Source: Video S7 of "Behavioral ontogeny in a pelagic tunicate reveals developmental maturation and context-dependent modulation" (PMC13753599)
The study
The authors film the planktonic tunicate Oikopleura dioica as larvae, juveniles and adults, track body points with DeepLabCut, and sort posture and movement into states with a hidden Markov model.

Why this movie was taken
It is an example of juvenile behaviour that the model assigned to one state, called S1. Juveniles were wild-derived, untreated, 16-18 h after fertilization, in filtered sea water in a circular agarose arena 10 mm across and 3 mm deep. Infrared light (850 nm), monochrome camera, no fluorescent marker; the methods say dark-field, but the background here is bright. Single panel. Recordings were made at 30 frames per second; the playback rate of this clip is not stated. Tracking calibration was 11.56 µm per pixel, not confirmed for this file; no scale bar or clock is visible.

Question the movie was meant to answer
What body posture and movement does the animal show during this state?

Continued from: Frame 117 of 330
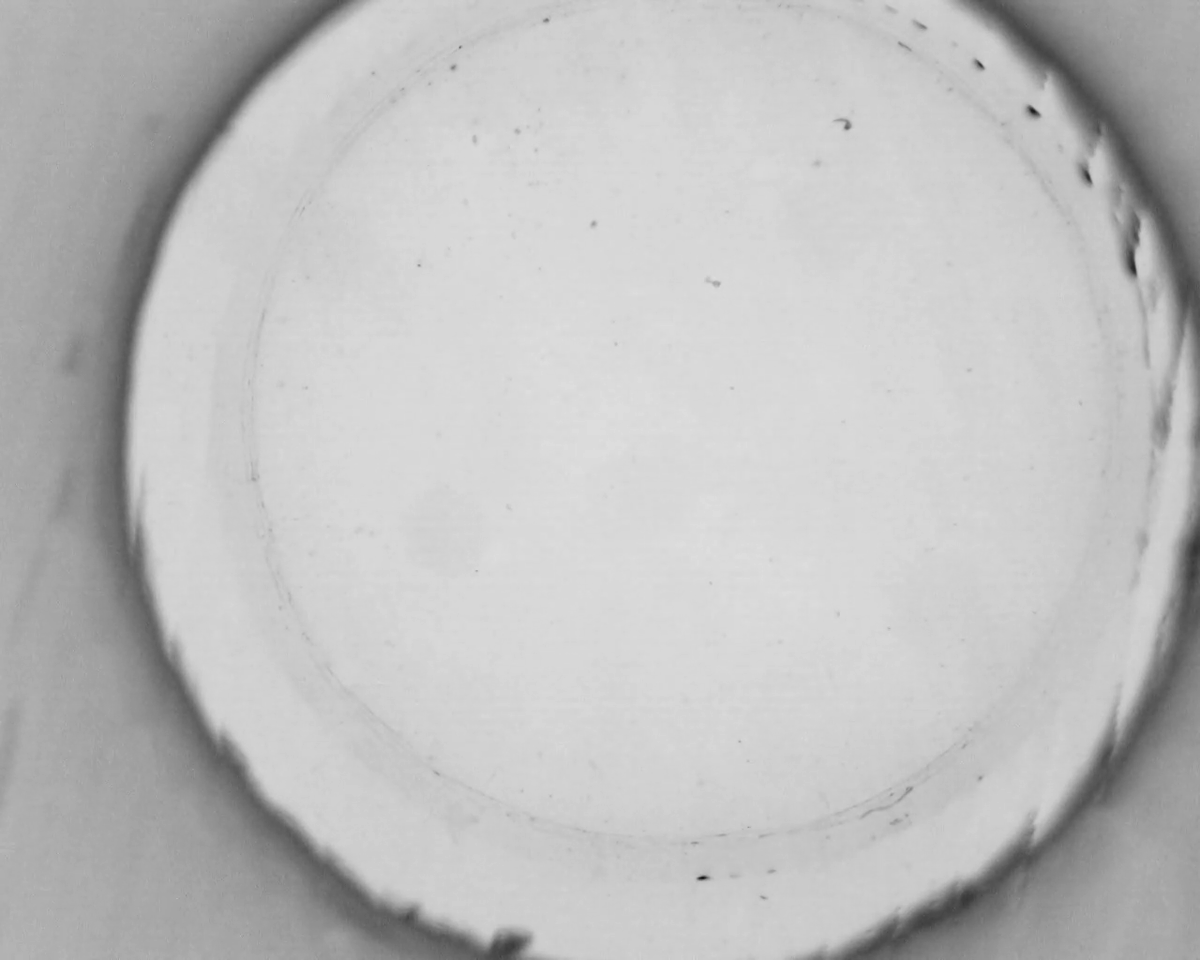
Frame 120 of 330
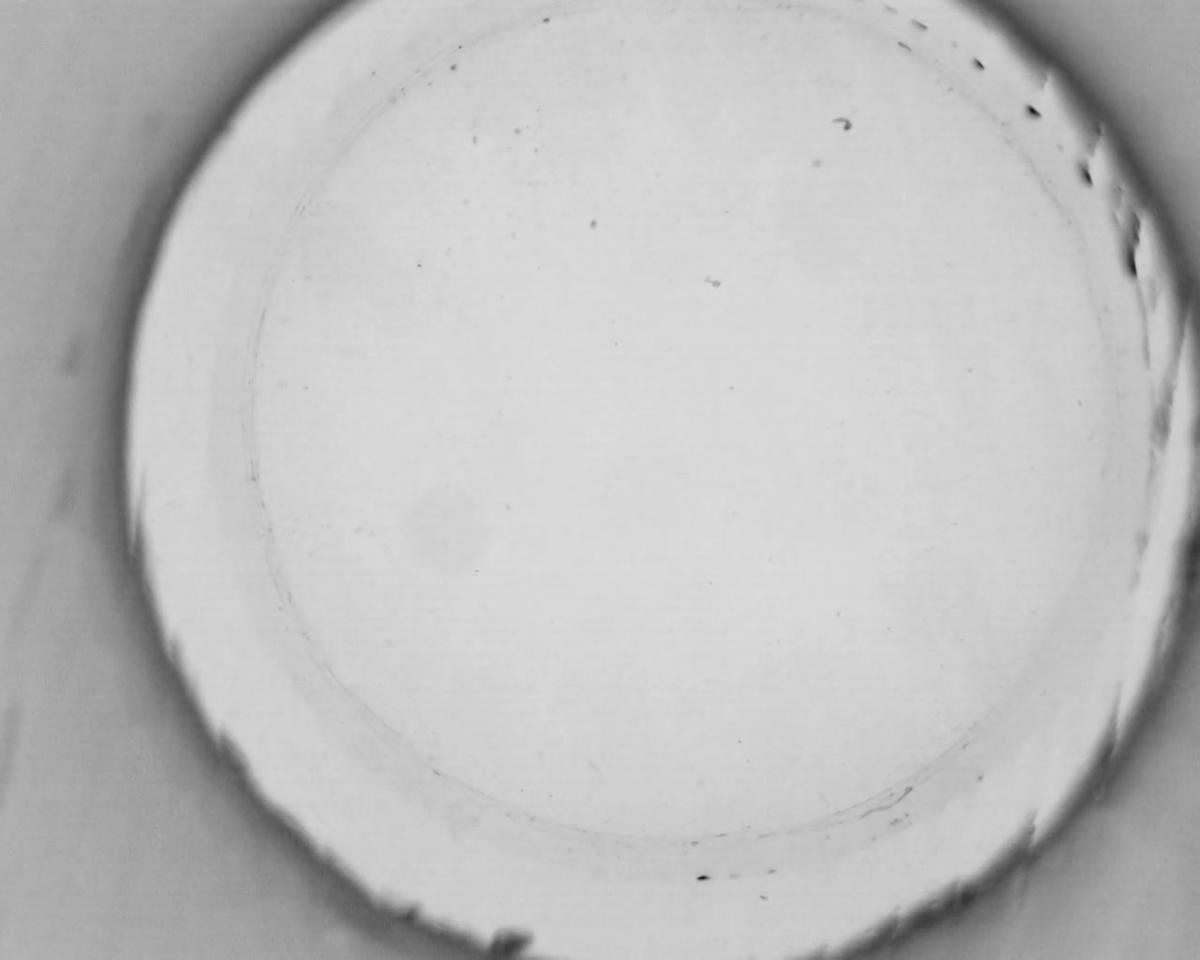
The juvenile remains inactive, trunk in the same place and tail at the same bend in four consecutive frames, about 0.1 s if playback matches recording. Alternating contraction of the two tail muscle bands would probably change the bend between some of these frames or smear the thin tail, and neither is visible.

Reduced rhythmic drive from the caudal motor neurons is therefore likely, though steady tone or a passive bend around the notochord would look the same. The tail remains on the side toward which it folded earlier, so the resting posture and the flexion share a direction. Perhaps one muscle band or the tail's own curvature is favoured, but the frames cannot show which.

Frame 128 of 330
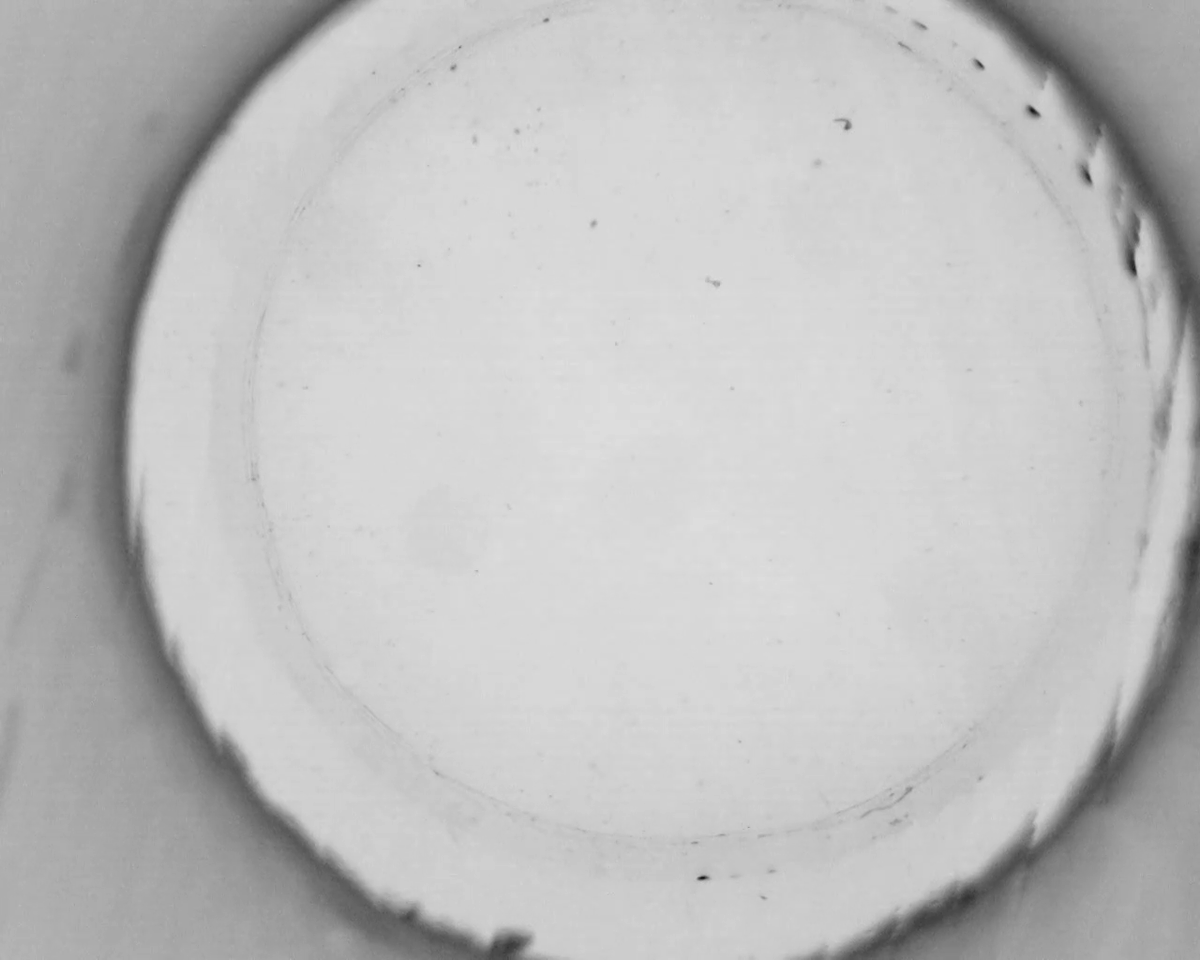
The juvenile stays inactive, its trunk and curved tail keeping the same place and bend through every frame of this interval, about 0.27 s if playback matches recording. At about eleven beats per second, the rate measured in warm water for animals pumping in their houses (PMC10688231), the tail would pass through almost three full cycles in that time. Sustained beating is improbable even at that speed.

The caudal motor neurons are probably not alternating the two muscle bands, and the notochord's stiffness or steady muscle tone could hold the curve. This long hold in one posture, after a single fold and return, points to a state of rest broken by isolated movements, though one flexion cannot show how often they come.

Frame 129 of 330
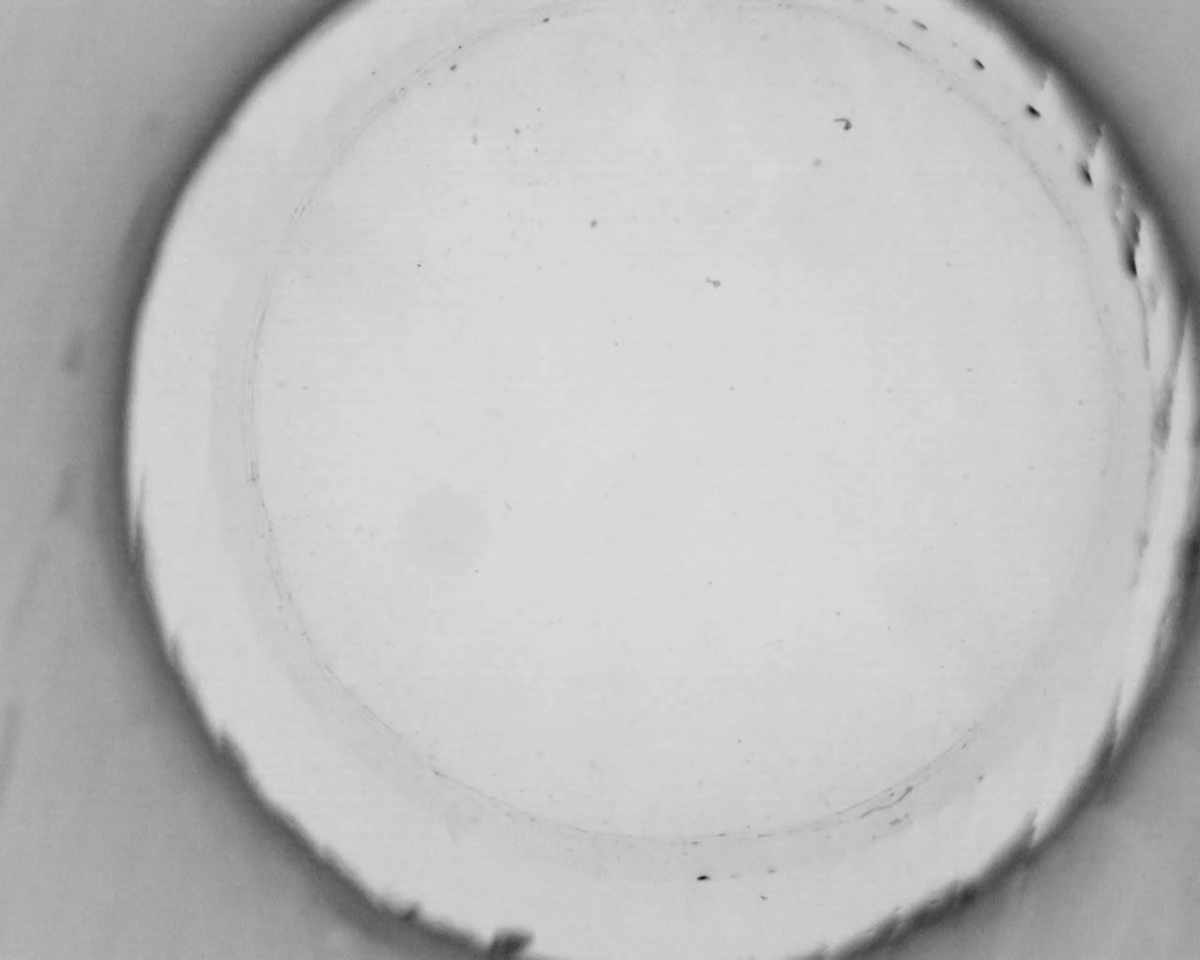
The juvenile shows no change in posture or position over this single step, about 0.03 s if playback matches recording. Trunk and curved tail match the previous frame, so no fold is starting here, though one step cannot separate quiet caudal motor neurons from steady muscle tone.

The background changes texture at once while every particle stays put, which fits video compression rather than water or animal movement. A faint round patch, roughly 1 mm across, becomes clearer in the same place. A mucous house could be about that size, but no trunk or tail is visible inside it and the animal lies elsewhere, so a blemish in the optics or agarose is likelier. Nothing shows a house around the animal itself.

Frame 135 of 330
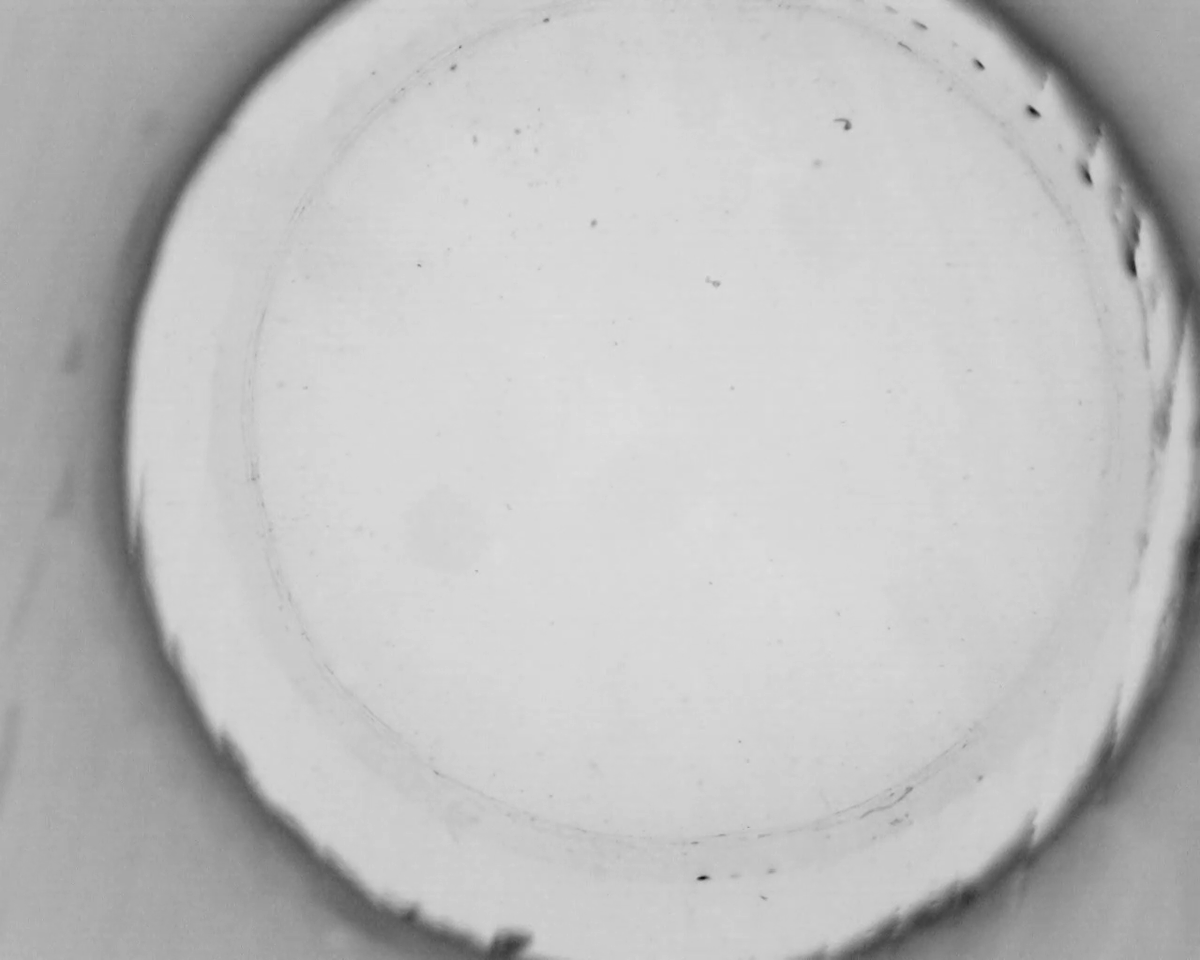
The juvenile shows no tail beating: trunk and tail keep their place and bend through the consecutive frames of this interval, about 0.2 s if playback matches recording. With every frame in view, a steady beat could look frozen only if it repeated exactly once or more per frame, 30 beats per second or a multiple, and that would probably smear the thin tail. The caudal motor neurons are therefore probably not driving the two muscle bands in alternation, while steady tone or the notochord's stiffness could still hold the hook.

Compression could hide very small movements but not one like the earlier fold, which stood out clearly. The rest since that flexion has now lasted between three and four seconds.

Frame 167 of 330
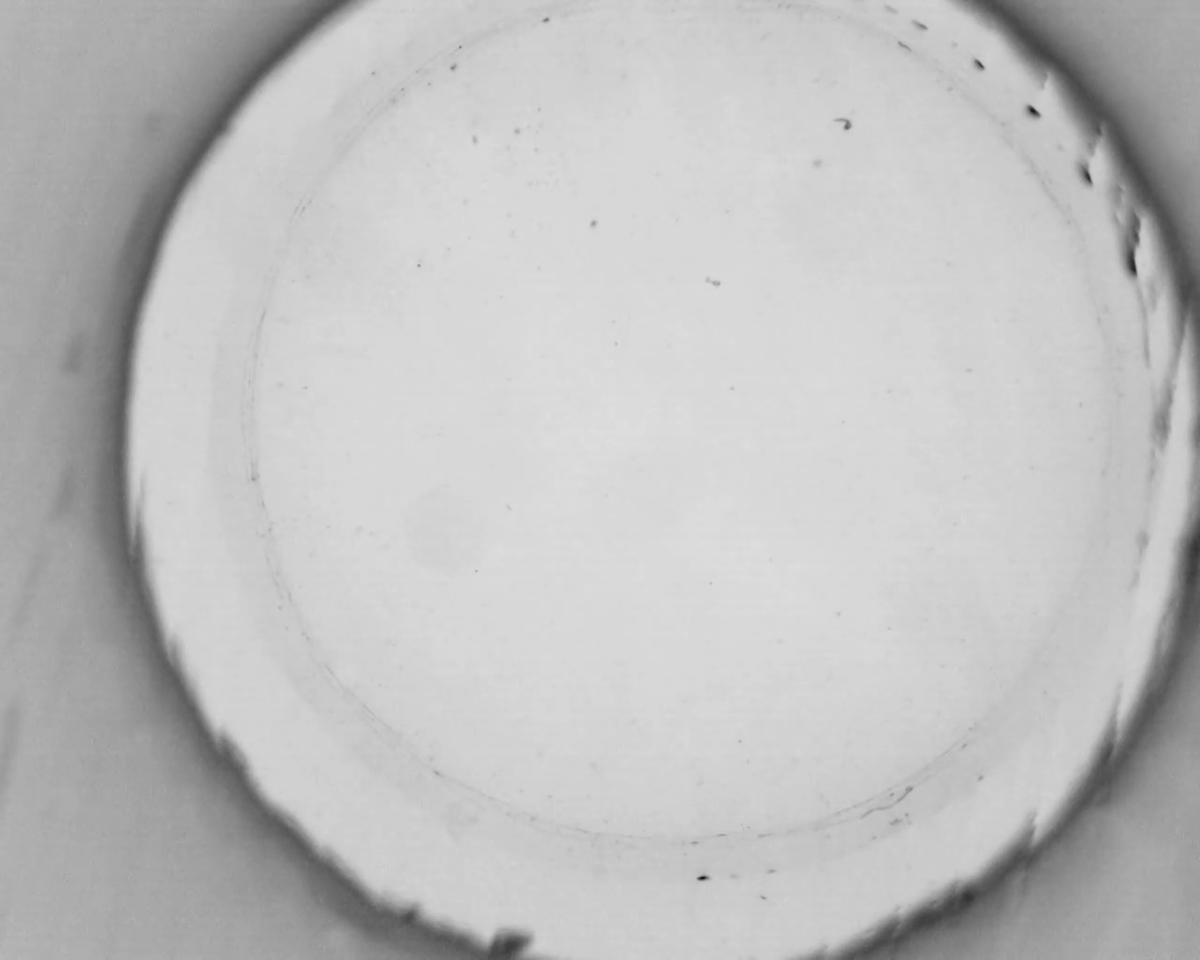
The juvenile continues to rest: it neither travels nor changes its tail bend over these 32 frames, about 1.1 s if playback matches recording. No frame shows a flick or a stroke, and the distance from tail tip to trunk varies only within measurement noise. The irregular particle nearer the centre stays fixed too.

Almost five seconds have passed since the tail last folded, much longer than that flexion lasted. Larvae of *Oikopleura* are known to beat their tails intermittently soon after hatching (PMC7921577), so long gaps between bursts of caudal motor drive would not be unusual for the species. The posture held during this gap is the open hook, with the tail bent through roughly a right angle near its base.

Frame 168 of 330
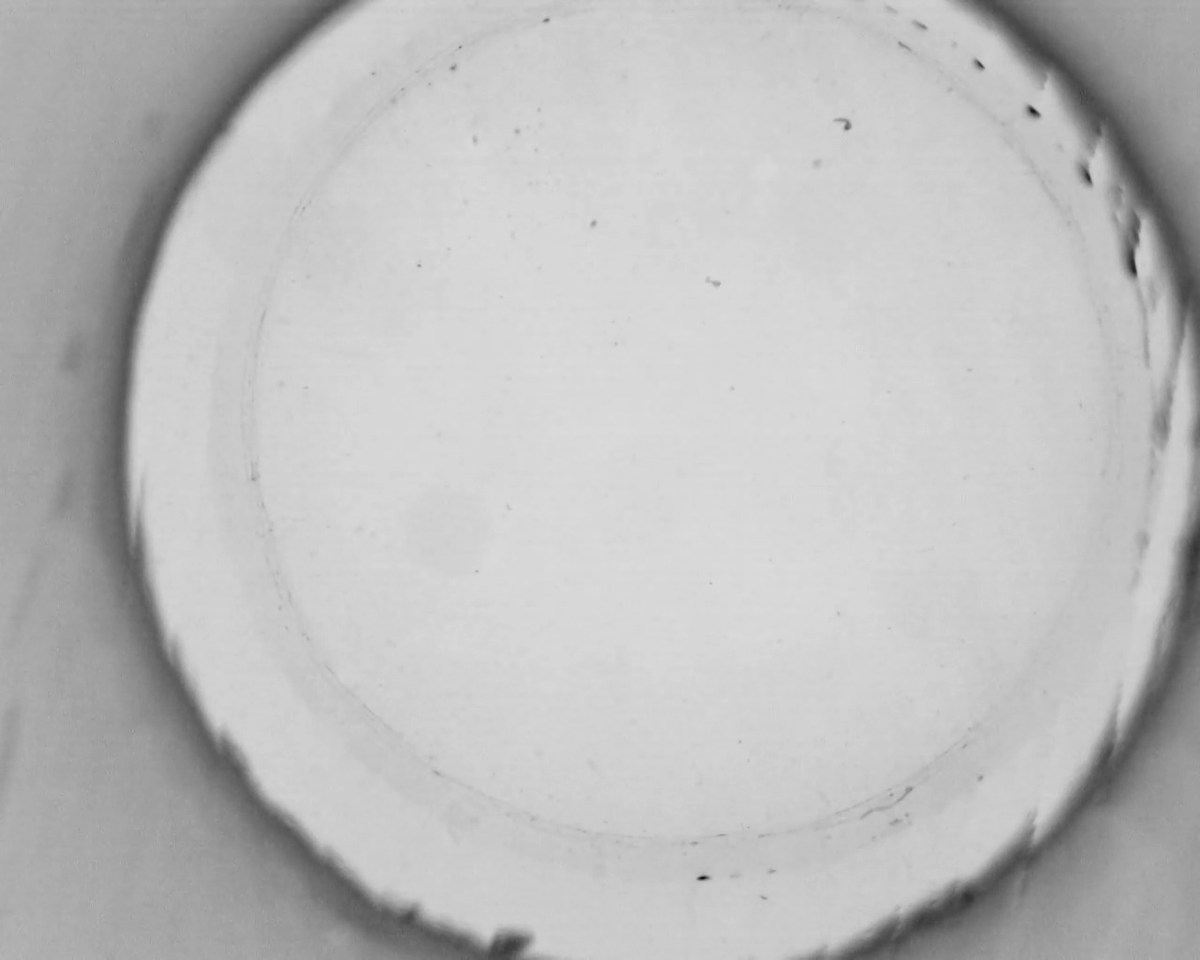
The juvenile shows no change in posture or position over this single step, about 0.03 s if playback matches recording. The trunk keeps its place and the tail its open hook. One step cannot tell a pause in caudal motor drive from steady tone in the tail muscle bands.

The background texture again changes all at once, so this is probably video compression redrawing the picture. That helps the biological reading a little: slow drift or creeping of the animal hidden by compression should have appeared as a jump in the redrawn body, and none does. The lack of net sideways movement is therefore probably real and fits an animal resting on, or stuck to, the floor.

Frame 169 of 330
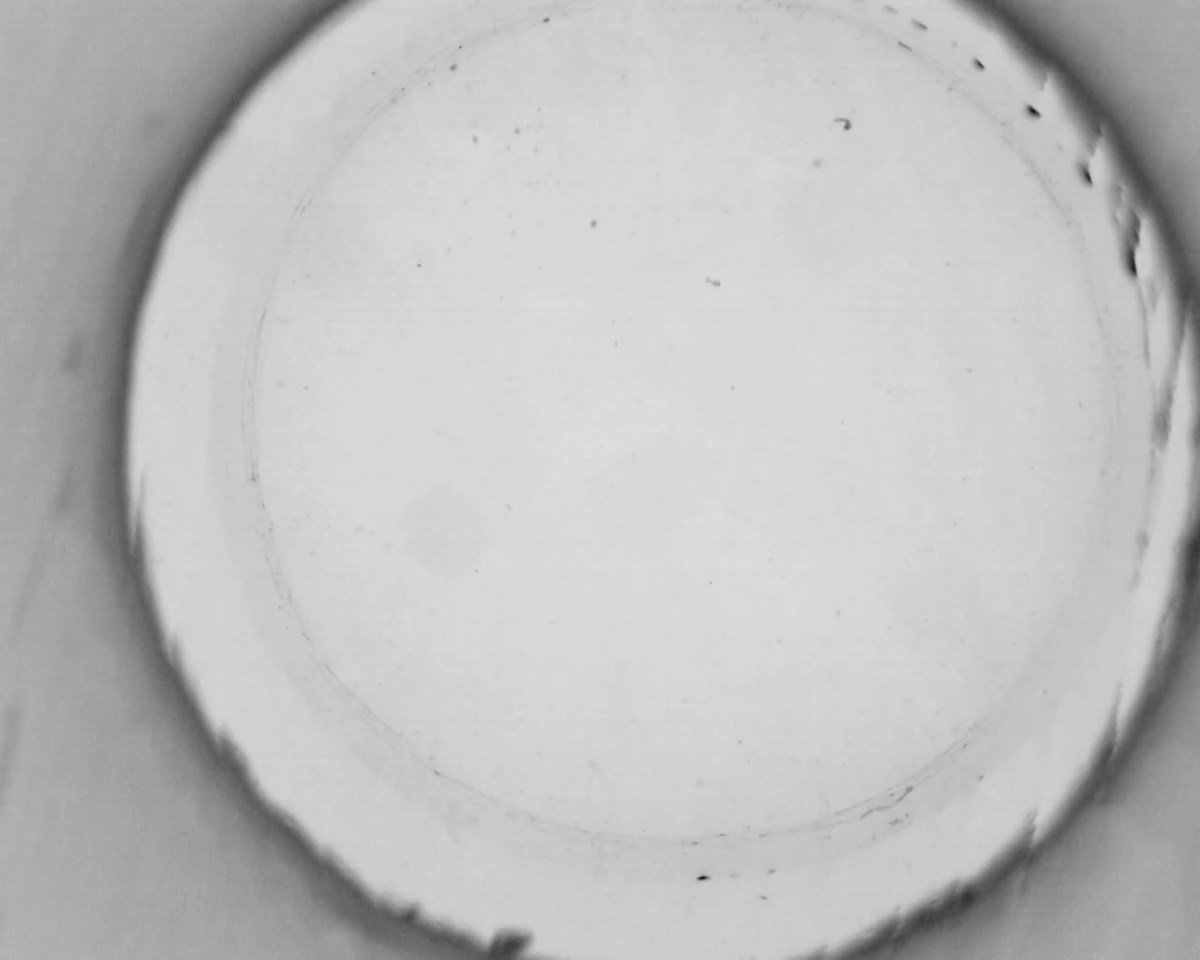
The juvenile shows no visible motor output over this single step, about 0.03 s if playback matches recording. Trunk and hooked tail match the previous frame, so no fold is under way, but one step cannot distinguish a pause in caudal motor drive from steady tone in the tail muscle bands.

The two-lobed particle nearer the centre, about 0.15 mm long, could be the size of a juvenile trunk. It lacks a tail and has not changed shape at any time, including while the animal folded its tail, so it is more likely debris than a second animal. Only faint background texture differs here, which fits compression.

